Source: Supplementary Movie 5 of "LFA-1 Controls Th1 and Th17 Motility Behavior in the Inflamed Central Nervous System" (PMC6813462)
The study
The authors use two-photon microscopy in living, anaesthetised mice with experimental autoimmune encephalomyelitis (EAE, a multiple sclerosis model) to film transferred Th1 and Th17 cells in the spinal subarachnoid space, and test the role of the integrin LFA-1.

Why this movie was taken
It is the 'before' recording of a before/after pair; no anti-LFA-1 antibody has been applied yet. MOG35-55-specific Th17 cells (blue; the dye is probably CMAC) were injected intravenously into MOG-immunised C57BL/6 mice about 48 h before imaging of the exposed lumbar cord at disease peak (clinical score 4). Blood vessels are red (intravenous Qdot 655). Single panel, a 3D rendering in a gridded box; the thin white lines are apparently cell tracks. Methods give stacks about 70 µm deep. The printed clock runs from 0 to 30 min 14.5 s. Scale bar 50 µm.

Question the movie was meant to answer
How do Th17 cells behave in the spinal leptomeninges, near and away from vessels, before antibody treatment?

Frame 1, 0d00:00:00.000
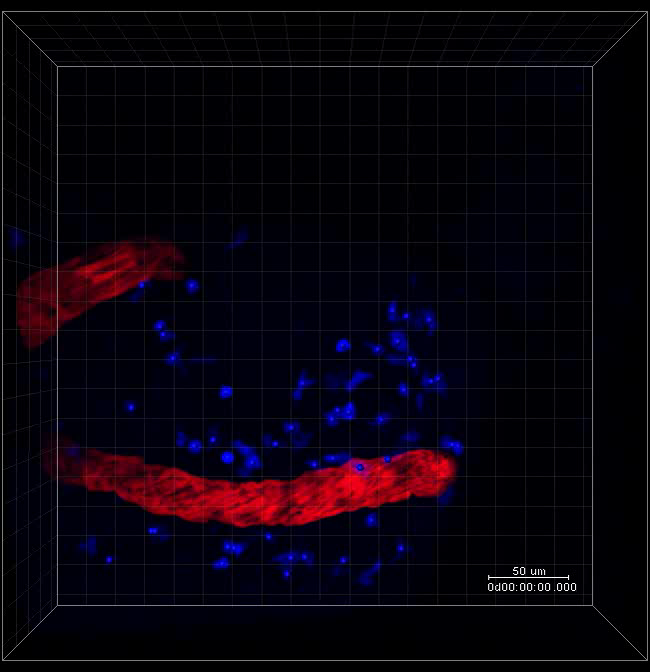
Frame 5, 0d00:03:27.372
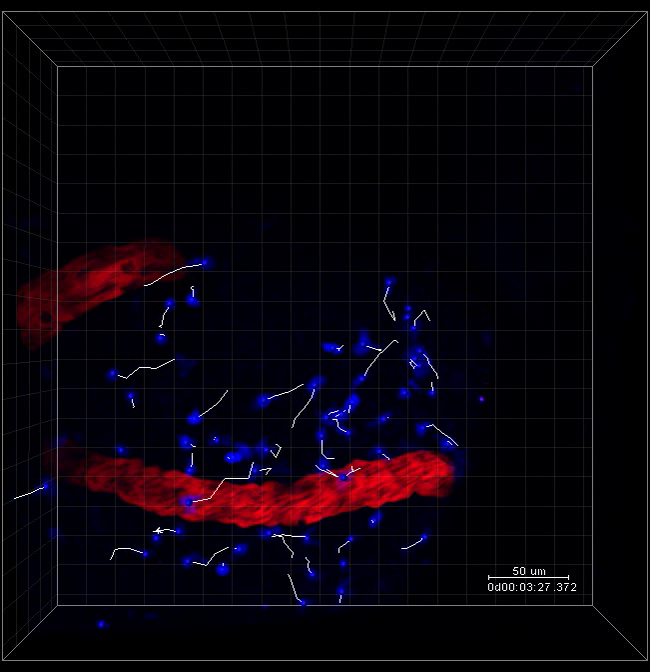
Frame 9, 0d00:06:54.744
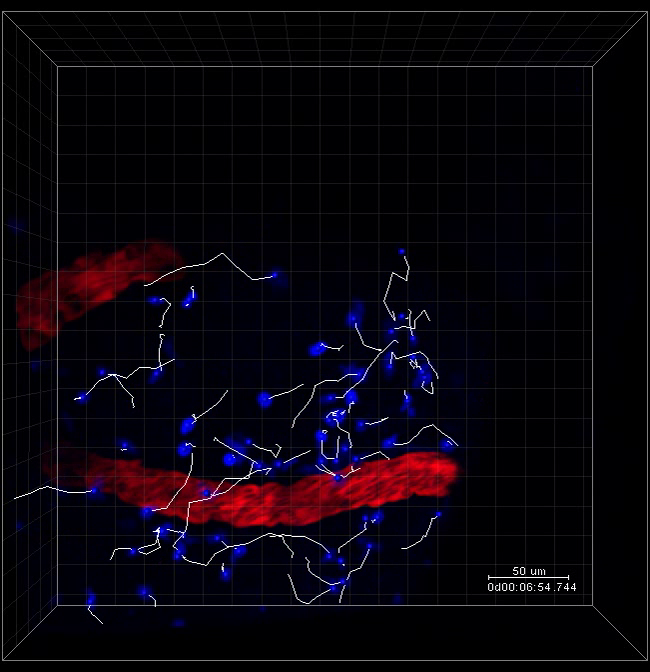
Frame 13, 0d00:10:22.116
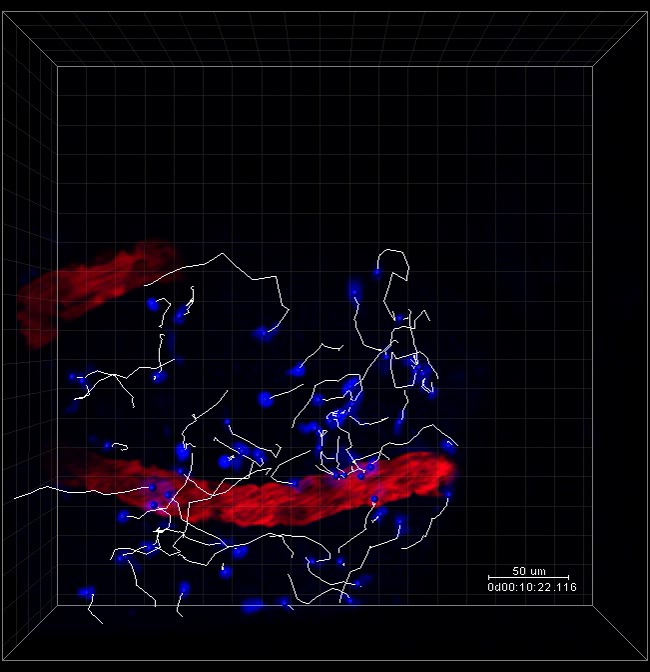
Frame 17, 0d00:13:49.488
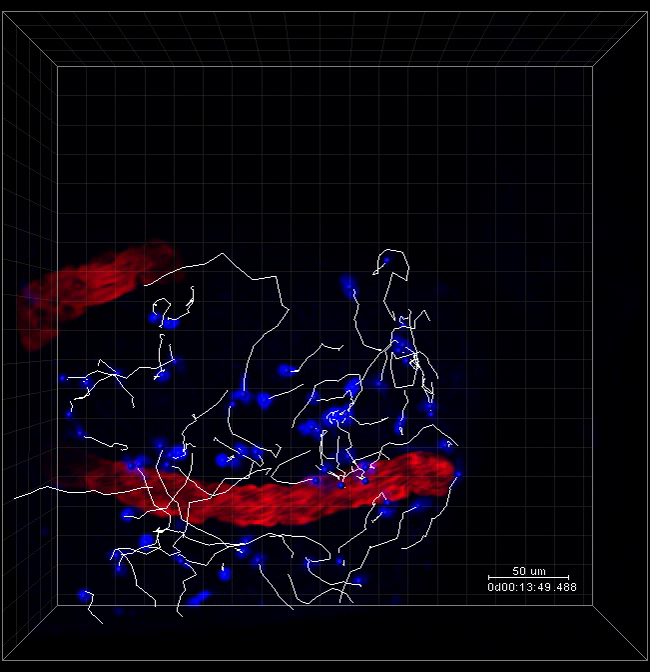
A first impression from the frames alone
Th17 search slows to less than half its starting speed before any antibody is given. Seen: tracks lengthen widely in frames 1-9, while later most cells shift little between frames and only a few fast movers remain. The notes estimate about 5 µm/min early, 3 by frame 17 and about 2 from frame 21. Inference: the untreated baseline is not steady. Antigen stops on unlabelled phagocytes may be accumulating, or light, temperature, anaesthesia or dye load may act. Fast exceptions persist to the last frames, so not every cell is impaired, which fits local stop signals somewhat better than uniform damage. This matters because slowing after antibody could be partly a continuation of this trend.

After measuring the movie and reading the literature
Immune cells stop before the blocking antibody arrives
In one untreated "before" movie of Th17 cells in the inflamed spinal cord coverings, mostly still cells rose from 15 of 70 to 39 of 70 within 30 minutes, close to the 47 of 74 filmed after the antibody, so this pair of movies alone cannot show that the antibody stopped them.

What cannot be tested comes first. No raw 3D stacks, light-dose or temperature log, labelled antigen-presenting cells, or recording of the gap between movies are available. The cause is therefore inferred, and the measured claim concerns one Th17 movie pair.

Th17 cells patrol the fluid space around the spinal cord, and Movie 5 is the untreated half of a before/after test of LFA-1. That baseline is not steady. Median step speed falls from 3.85 to about 1.5 um/min and then levels; the mean falls about 40%, less than the headline claim. Mostly arrested cells rise from 15 of 70 to 39 of 70. Followed individually, 27 of 33 tracks spanning most of the movie slow down. A weaker subset, long tracks present by frame 4, gives 18 of 28 (p=0.065). The same test finds no significant slowing in Movies 1, 2, 4 and 6. Measures that need no linking agree.

Cells still moving keep most of their speed, so the main change is more stopping. This resembles the effect the paper reports after antibody: arrest index 0.31 to 0.49 with little change in movers. In this pair most of it precedes antibody. Early Movie 6, with 47 of 74 cells mostly arrested, is not distinguishable from late Movie 5, although its mean is lower.

Several results limit the claim. Th1 Movie 3 slows less, and its cells before signal loss remain faster than those after antibody, so an added antibody effect stands there. Untreated Movies 1 and 2 do not slow. The paper's isotype control shows no velocity change, and a later paper of matching design finds Th1 unchanged after another antibody. A universal drift is excluded by these.

For cause, slowing is field-wide and not clearly clustered, which makes me favour tissue or imaging conditions, at about 45%. The first reader's antigen-stop idea remains possible (25%); persistent fast cells fit it but do not select it. Spots enlarge and the vessel narrows during the slowing, so a depth or display change is a live rival.

The paper plots whole-track means and time projections for this experiment. Its only speed-against-time panel covers three cells per type for five minutes in another field. Nine searches found no report of this decline. The deciding step is to plot the authors' 3D speeds against time in every before, isotype and antibody recording, comparing the last ten minutes before with the first ten after.

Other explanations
1) Antigen stops on unlabelled phagocytes, about 25%. For: more arrest with movers little affected; antigen-driven deceleration is known in EAE cord. Against: field-wide onset 48 h after transfer; nearest-neighbour distance not progressively smaller (14.8, 13.1, 10.9, 13.1, 12.1 um); neighbours vs speed rho -0.06, p 0.06. In Movie 3 that correlation is significant (rho -0.13, p 2.5e-6), slightly in favour. Needs APC label or signalling reporter: cannot be run.
2) Depth, focus or display change, about 15%. For: spots enlarge, vessel narrows. Against: spot count stable; 27/33 spanning tracks slow. Needs raw stacks: cannot be run.
3) Turnover, motile cells leaving, about 10%. For: young late track pieces faster (2.74 vs 1.22 um/min), but fast tracks fragment; early-start tracks only 18/28 slowed. Against: 27/33.
4) Tracking artefact, about 5%. Against: flat in four movies with the same code.
5) A real added antibody effect is compatible with all of these: cells may have recovered in the 30-60 min gap and been slowed again. No recording of the gap exists.

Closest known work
Nearest: PMC6813462 (source, opened). Same cells, same field, same rise in arrest, assigned to LFA-1 blockade. Left as new: in its representative Th17 pair most of that rise occurs inside the untreated recording.
PMC10151683 (passages opened): closely matching before/after design; anti-alpha4 slows Th17, Th1 unchanged (3.8 vs 3.6 um/min), which speaks against a universal drift.
PMC5116921 (passages opened): review; antigen causes T-cell deceleration and arrest in EAE cord. Same behaviour, but antigen was infused or cell types compared.
PMC6423744 (passages opened): T cells very slow below 5 mmHg oxygen in tumours and marrow; possible mechanism, other tissue.
PMC7694901 (passages opened): Th1/Th17 motility in EAE CNS; no time trend in passages read.
Nine searches showed no report of pre-antibody slowing here; keyword search of titles and abstracts could miss it.

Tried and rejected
Tracker settings: fall persists. Built-in bias of the within-track test: rejected, flat in Movies 1, 2, 4 and 6. Lateral drift: too small. Bleaching: blue signal rises, count stable. Confined to vessels, one half, or dim cells: no. Clustering of stopped cells: not clear in Movie 5. Movie 6 newly imaged versus previously imaged region: 2.20 vs 1.46 um/min, the direction expected if exposure slows cells, but only 40 outside steps and cells mix, so not used. Movie 3 as a full match to its after-movie: rejected; before signal loss its cells are still faster than early Movie 4 (p=0.012).

